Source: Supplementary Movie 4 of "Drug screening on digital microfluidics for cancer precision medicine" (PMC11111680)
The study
The authors build a portable digital microfluidic device, in which voltages applied to flat electrodes act on single droplets, and use it to test drugs on small numbers of tumour cells from mouse xenografts (human MDA-MB-231 breast cancer cells) and from liver cancer patients.

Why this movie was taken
It is a demonstration of droplet handling with cells on board, not a drug test. A droplet containing fluorescently labelled cells (green) sits on the chip. In the drug tests live cells are stained with CellTracker Green CMFDA; the dye and cell type used in this movie are not stated. Labels in the frames point out the droplet and the electrodes (large, faint green squares); the small bright green squares are not labelled. In the paper's protocol the chip is glass, filled with silicone oil, and the actuation signal is about 70-120 V. Single panel, played at 4X speed (printed); no clock. Scale bar 300 µm.

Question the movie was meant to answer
How do the droplet and the cells inside it behave on the chip when electrodes are actuated, and what does the path look like afterwards?

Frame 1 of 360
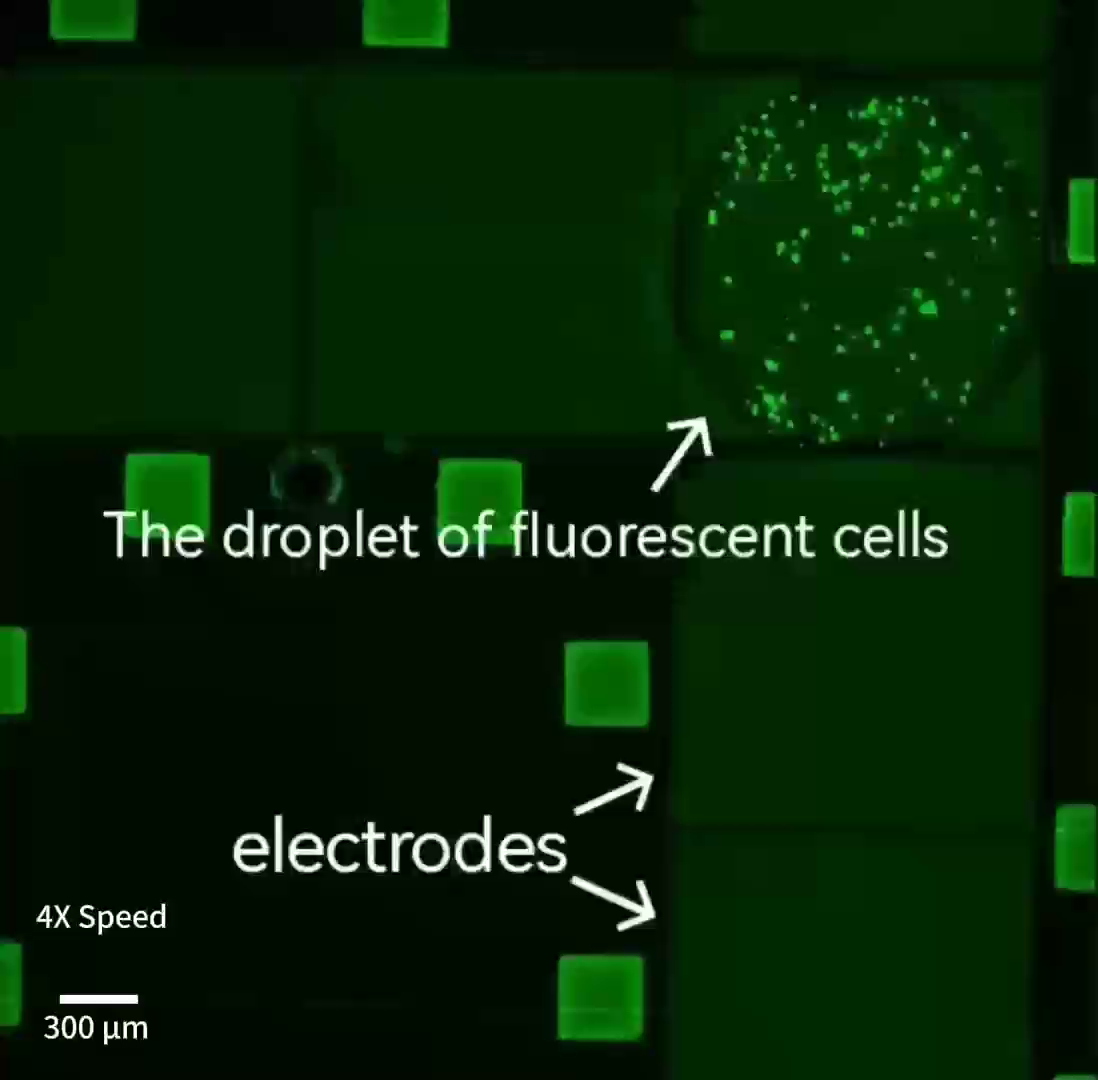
The system is a suspension of labelled cells enclosed in a single aqueous droplet, which acts as a tiny, movable culture vessel. In the paper's protocol silicone oil surrounds the droplet, so the oil-water interface confines the cells and their medium. The cells do not need to crawl: a voltage on a neighbouring electrode makes that surface effectively more wettable, pulling the droplet's edge onto it, and the cells should be carried by the flow inside. If the label is CellTracker Green CMFDA, as in the drug tests, esterases in live cells convert it to a fluorescent product that stays inside, but the dye here is not stated. The movie will probe whether cells travel with the droplet or are left behind on the path.

At present the droplet, about 1.4 mm across, rests on roughly one electrode, at the corner where a row and a column meet. It holds well over a hundred bright cells, all within its rounded boundary. They are mostly single, with a few probable clumps, and are crowded toward one side and parts of the rim, probably because earlier flow or settling left them unevenly mixed. The neighbouring electrodes carry no visible cells, giving a clean baseline. One frame cannot show whether cells adhere, or whether they are viable.

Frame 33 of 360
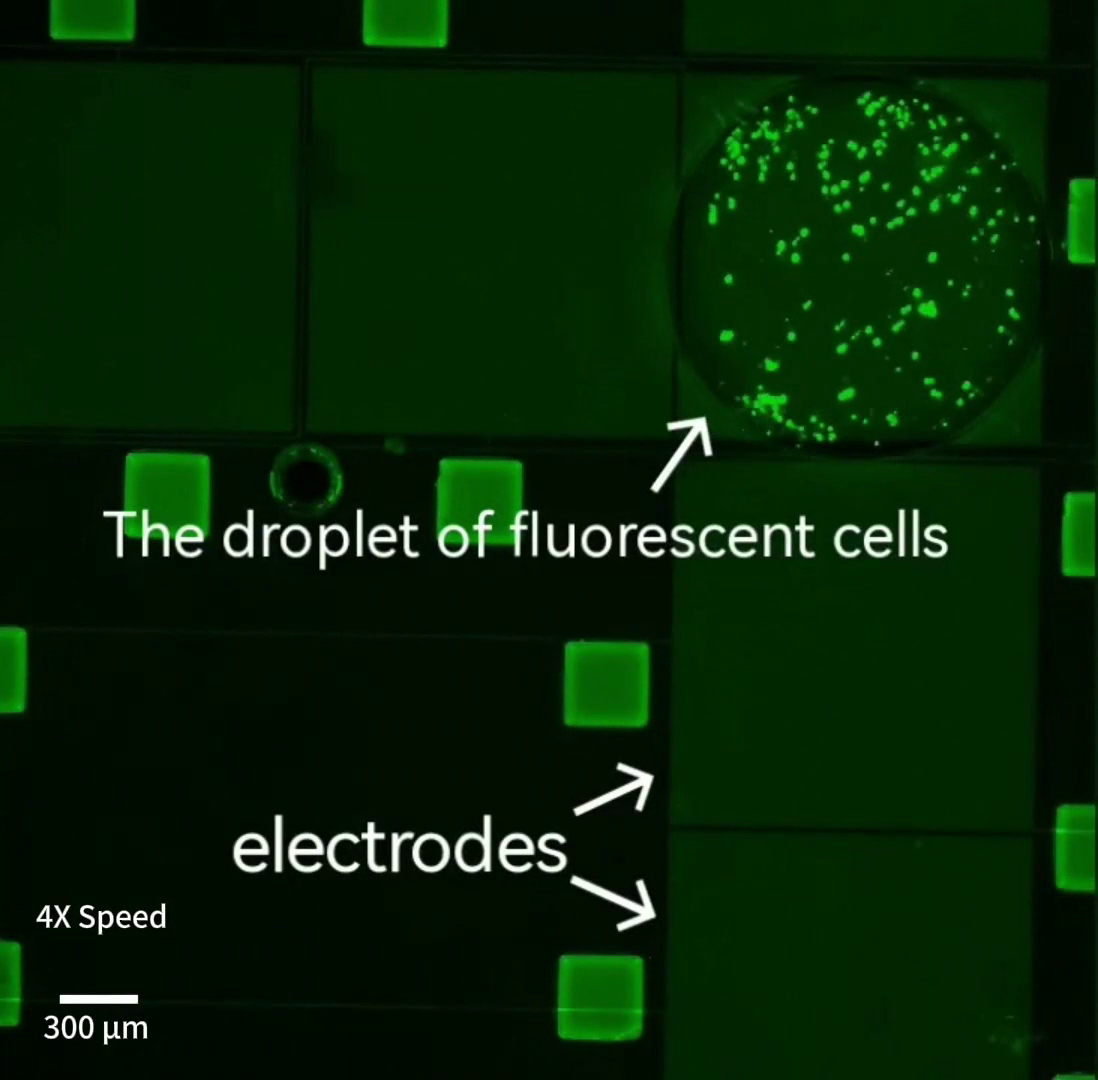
For most of this interval the droplet holds a resting suspension: the cells keep the same spacing, and the droplet stays on its electrode. Cells this large diffuse very little, so their fixed positions mean there is almost no flow inside. Many have probably settled onto the lower surface. That would keep them still without firm attachment, so this pause does not tell us whether they adhere.

The last frames show that the rest is ending. Many cells near the rim appear twice, once in their resting place and once displaced, the groups along the side nearest the row look denser, and faint streaks cross the rim toward an electrode corner. Interior cells, including the large clump, have not moved. The liquid is probably starting to spread on the electrode it already occupies, as if that one were energised, and one picture has recorded the cells before and after.

The neighbouring electrodes gain no cells. A small bright cluster does lie in the far corner of the lowest electrode, which the droplet has not yet visited, so the path was not perfectly clean to begin with.

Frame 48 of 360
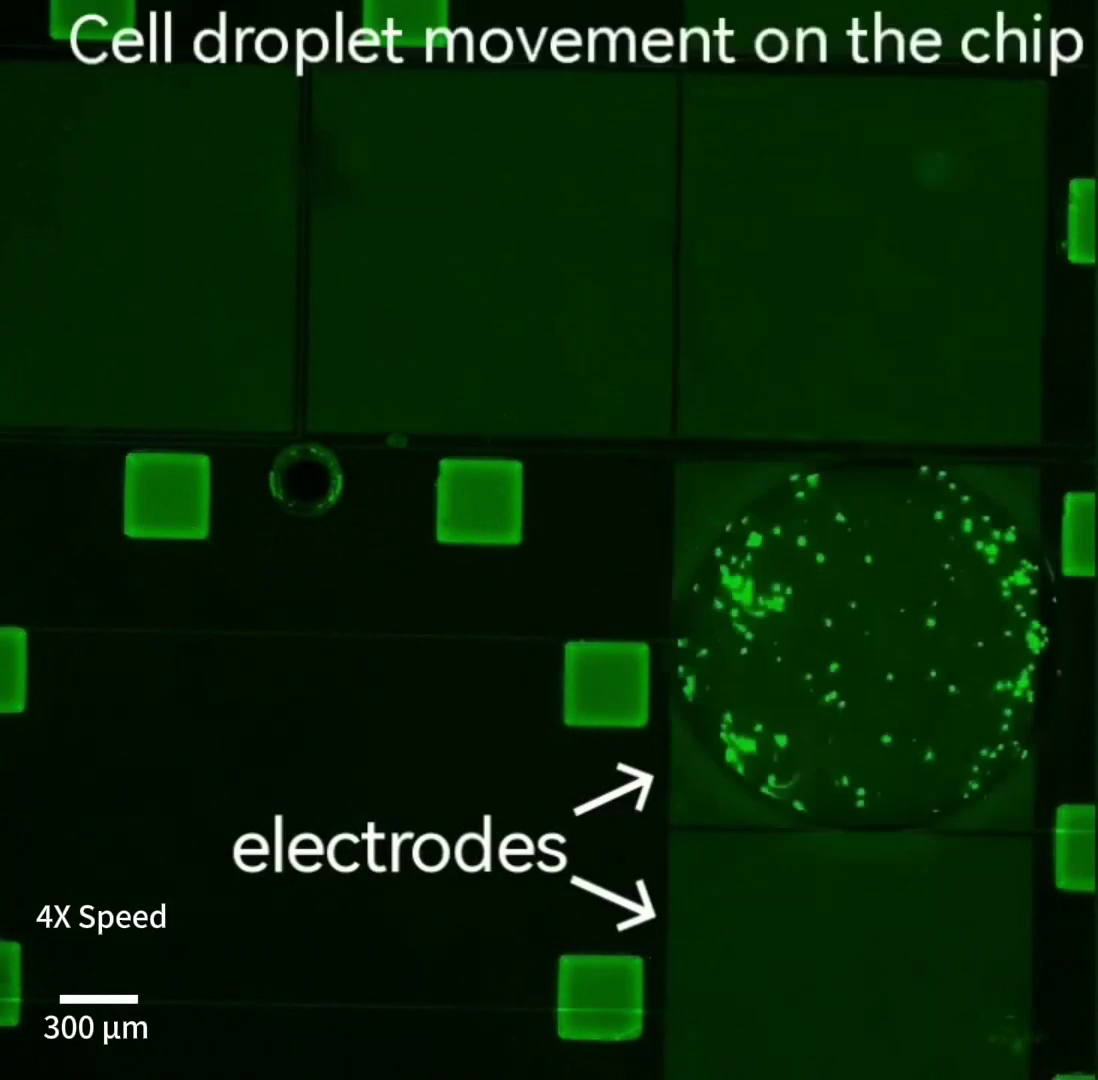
The droplet has carried its cells onto the next electrode down the column, consistent with electrowetting pulling its leading edge there. Before leaving, it springs back from a brief spread in place: the rim is round again, but cells near it stay displaced by about 40 µm, some by 85 µm, while most interior cells move by about 10 µm. The doubling seen earlier was therefore real motion at the periphery.

Almost no cells stay behind: the vacated electrode shows one faint, hazy patch and no distinct cells. A similar glow lay at that spot beneath the droplet before it left, so the patch is probably not a new deposit. Even if many cells had settled during the rest, they were not held firmly enough to resist the flow. Each picture sums light over an interval and is held for about six frames, so old and new positions share one picture and the speed of the crossing cannot be judged.

The suspension has been stirred as well as moved. Cells now gather along both flanks, leaving the centre sparser, and on arrival many are streaked, with curved trails near one corner. This suggests recirculating flow, probably driven by drag at the plates and the moving rim. The cells first spread toward the electrode's corners, then the droplet rounds up, probably as the voltage drops and interfacial tension takes over.

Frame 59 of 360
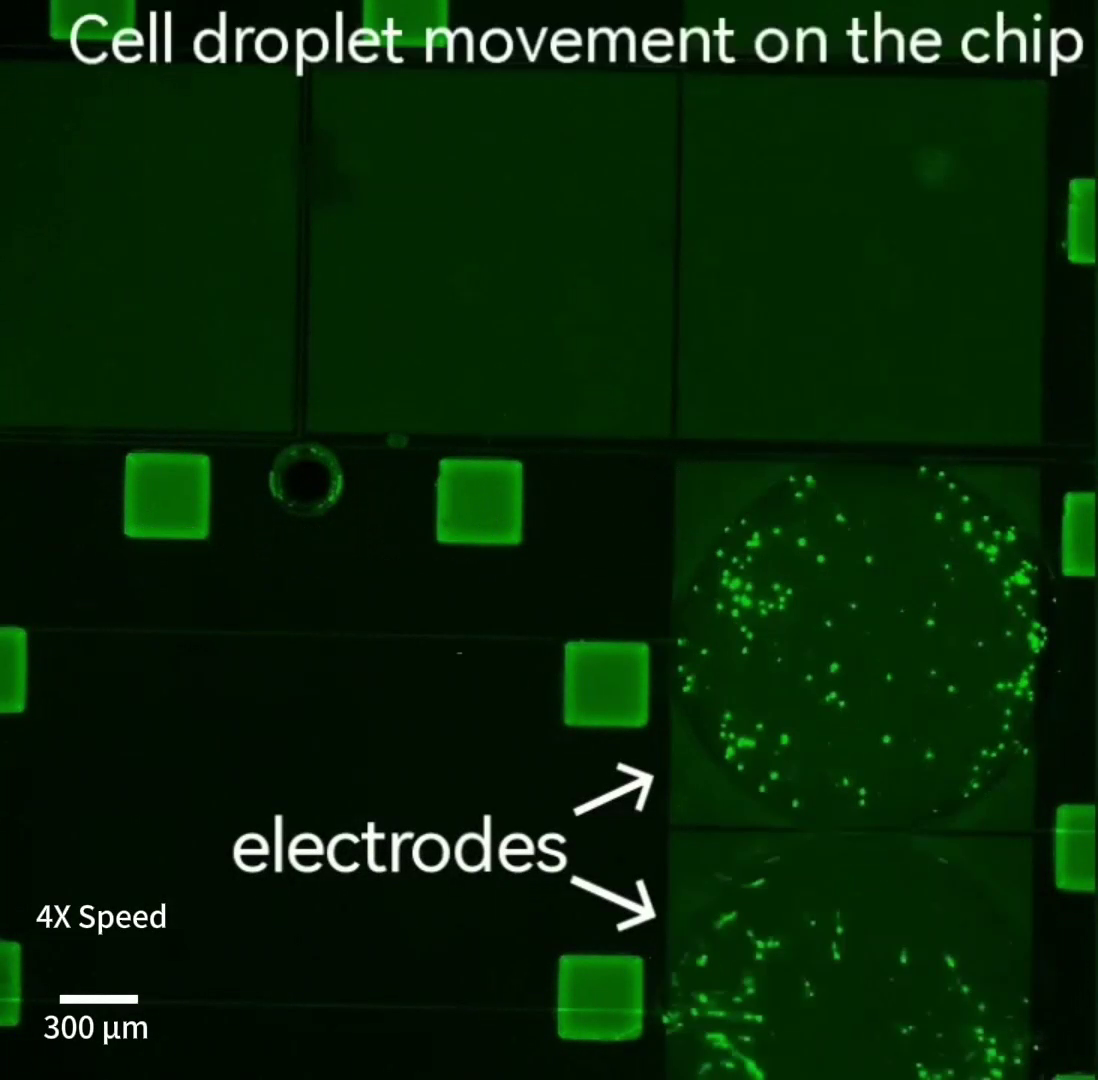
The droplet appears to have taken another step down the column. After a short rest with the cells fixed in place, a second rounded outline full of cells appears on the next electrode. The original droplet still shows too, with its intact rim and the same cell pattern. One droplet is unlikely to have duplicated its contents, so this picture most likely records the old and new positions together. The sharp cells on the starting electrode are therefore not evidence of adhesion; that needs a view after the overlap clears.

On the new electrode, many cells are drawn into streaks, lengthwise in the middle and sideways or oblique near the flanks. The liquid is probably still shearing and spreading outward as the rim settles, though the sense of flow cannot be read.

Before the step, the dense flank masses resolved into mostly separate cells and the curved trail vanished. Those cells were therefore crowded rather than firmly clumped, and the trail probably recorded late flow that died away once the droplet had settled.

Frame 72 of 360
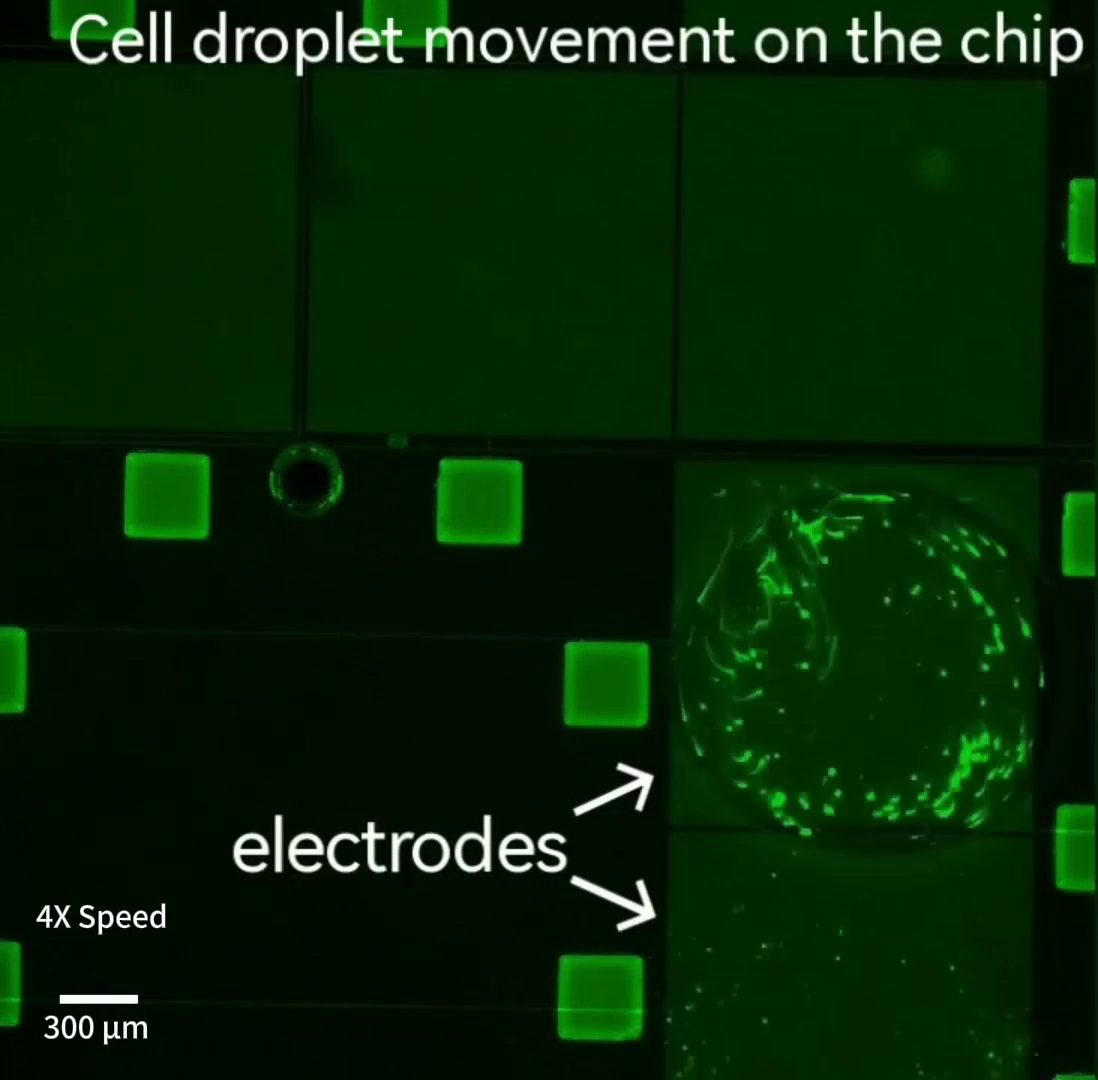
The droplet has reversed direction, returning its cells to the electrode they had just left, probably because that electrode was actuated again. While the droplet rested on the lower electrode, the vacated one showed no distinct cells. This confirms the earlier downward step and shows that the cells visible there did not adhere measurably.

The return has stirred the suspension again. The cells now form a broken ring with a sparse centre, and many are streaked along the rim, with a hooked trail curving inward on one flank. The pattern fits paired recirculation in a confined moving droplet, where drag at the plates and the moving rim turns the liquid back on itself. The direction of rotation cannot be read from these trails. The dense group on the trailing side is probably cells swept together, rather than newly bonded.

Faint dots on the lower electrode match the cells' previous positions, so they are probably a fading video blend. Whether any cells truly remain there needs a later view.

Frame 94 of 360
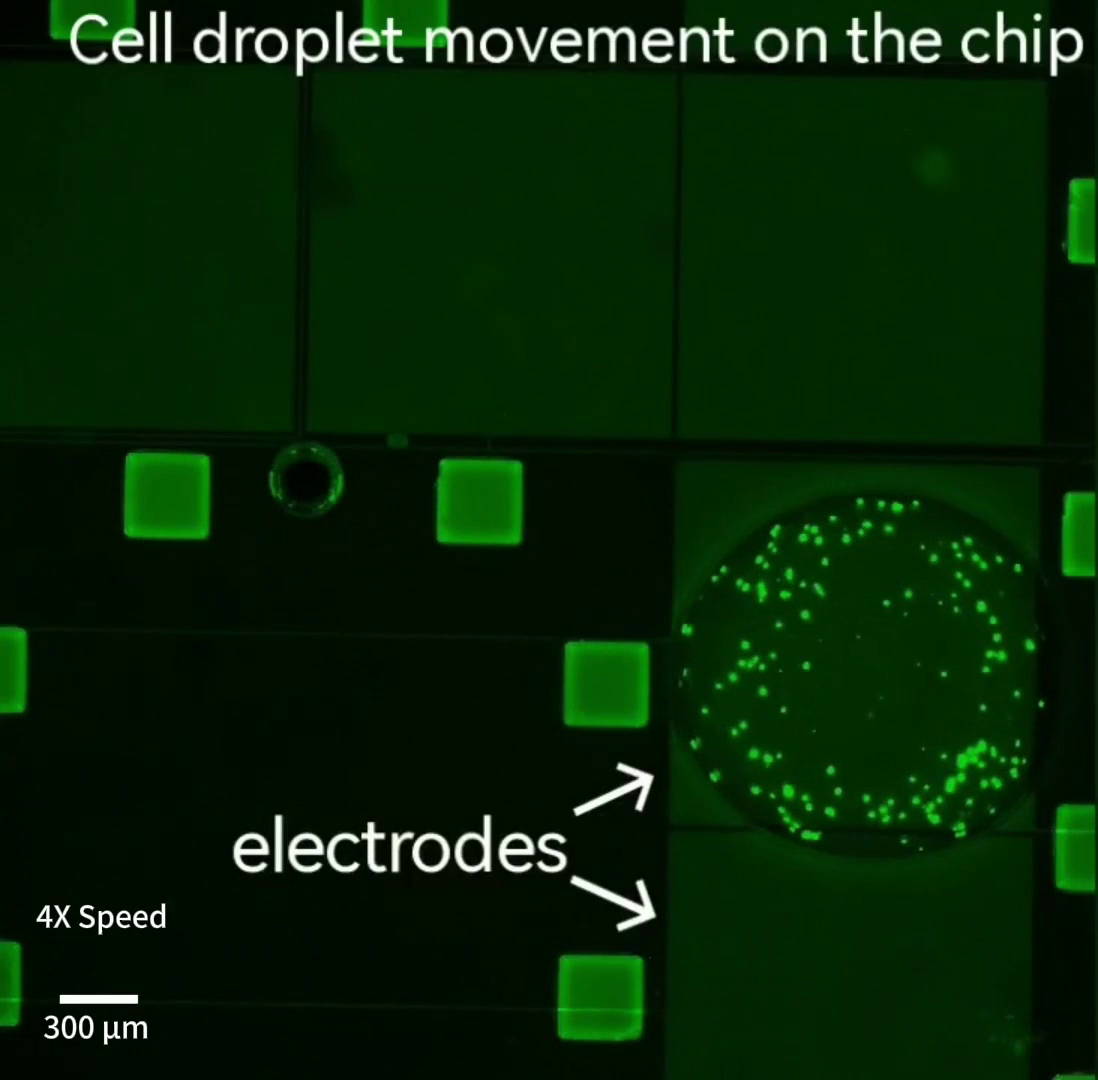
The suspension settles on the upper electrode, and most cells are left in the arrangement that the last step gave them. The streaks collapse into round single spots within a few frames. They persist longest at one corner of the leading side, where a small swirl remains briefly before fading, so my earlier reading of paired recirculation was too strong: the trails show a clear swirl on one flank only. In so thin a liquid layer viscosity should stop the flow almost at once, so what remains is probably driven by the rim relaxing to its rounded shape. Cells near the rim do keep creeping, by about 20 µm and then about 12 µm every six frames, while those farther in soon almost stop.

The broken ring and sparse centre persist, because cells this large barely diffuse and this creep is too small to refill the middle. The dense trailing group resolves mostly into separate cells, which favours crowding over firm clumping.

The dots on the lower electrode vanish, confirming that they were the droplet's previous position recorded in the same picture. Only the faint bright patch near its far corner remains. It was there before the first visit, so the cells did not leave it, and this path too shows no appreciable adhesion.

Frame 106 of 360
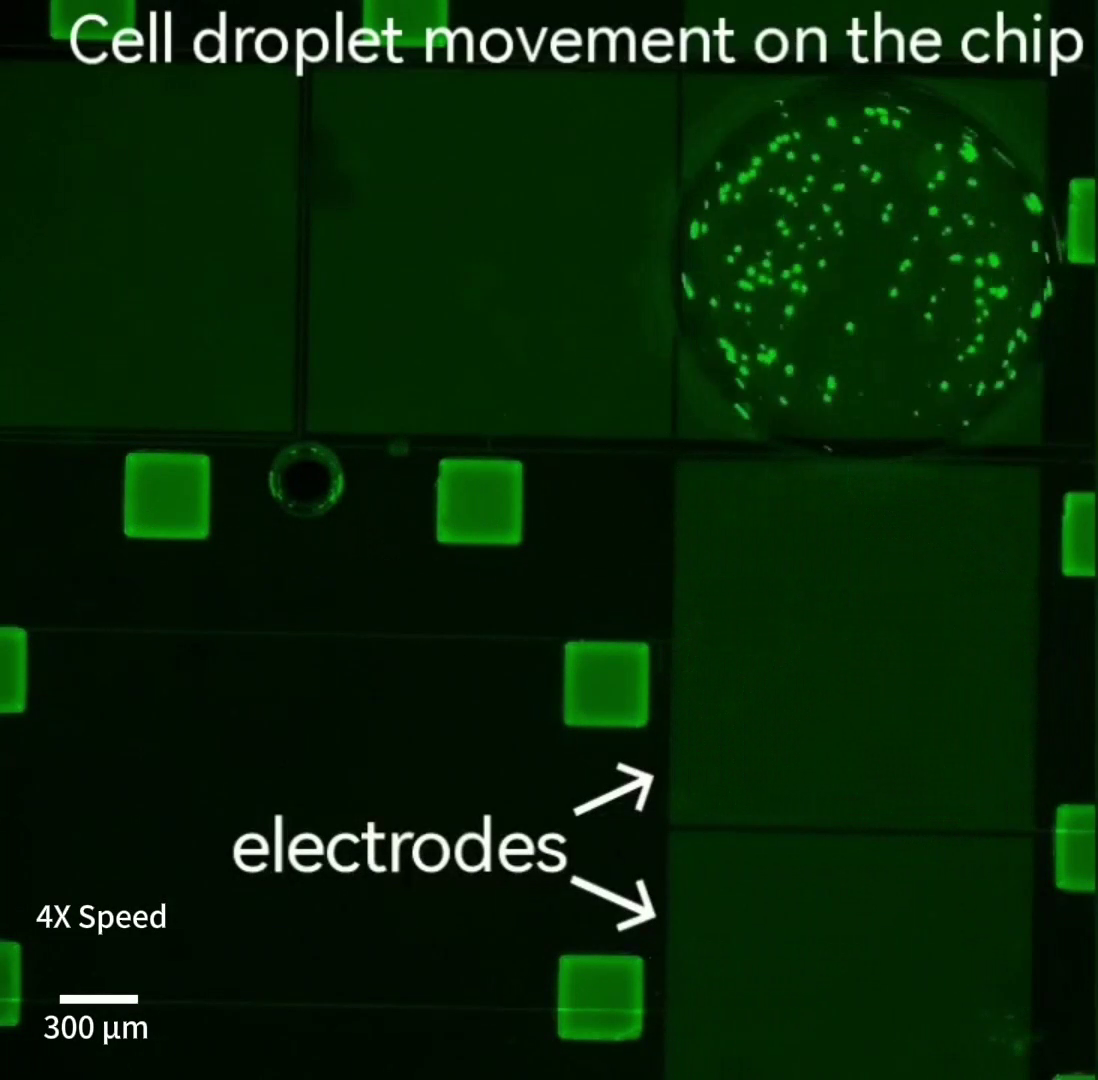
The droplet makes a second step back, carrying its cells up the column to the corner electrode where the movie began. Before leaving, it spreads into the corners of its current electrode: the round rim disappears and cells near the edge streak outward, while the few central cells hardly shift. This suggests that the occupied electrode was energised first, pulling the liquid's edge outward, before the voltage passed to its neighbour. The crossing itself is not resolved.

On arrival, many cells are streaked near the flanks. As the rim rounds up, most shorten to spots, while short dashes lying along the rim suggest that flow there outlasts flow in the interior.

The cells are again remixed. The sparse centre partly fills and the dense trailing group disperses, strengthening the case for crowding rather than bonding between cells. Faint dots on the vacated electrode match old positions and then vanish, so they were probably a blend; no distinct cells remain. The haze on the lowest electrode persists, but its origin is uncertain.

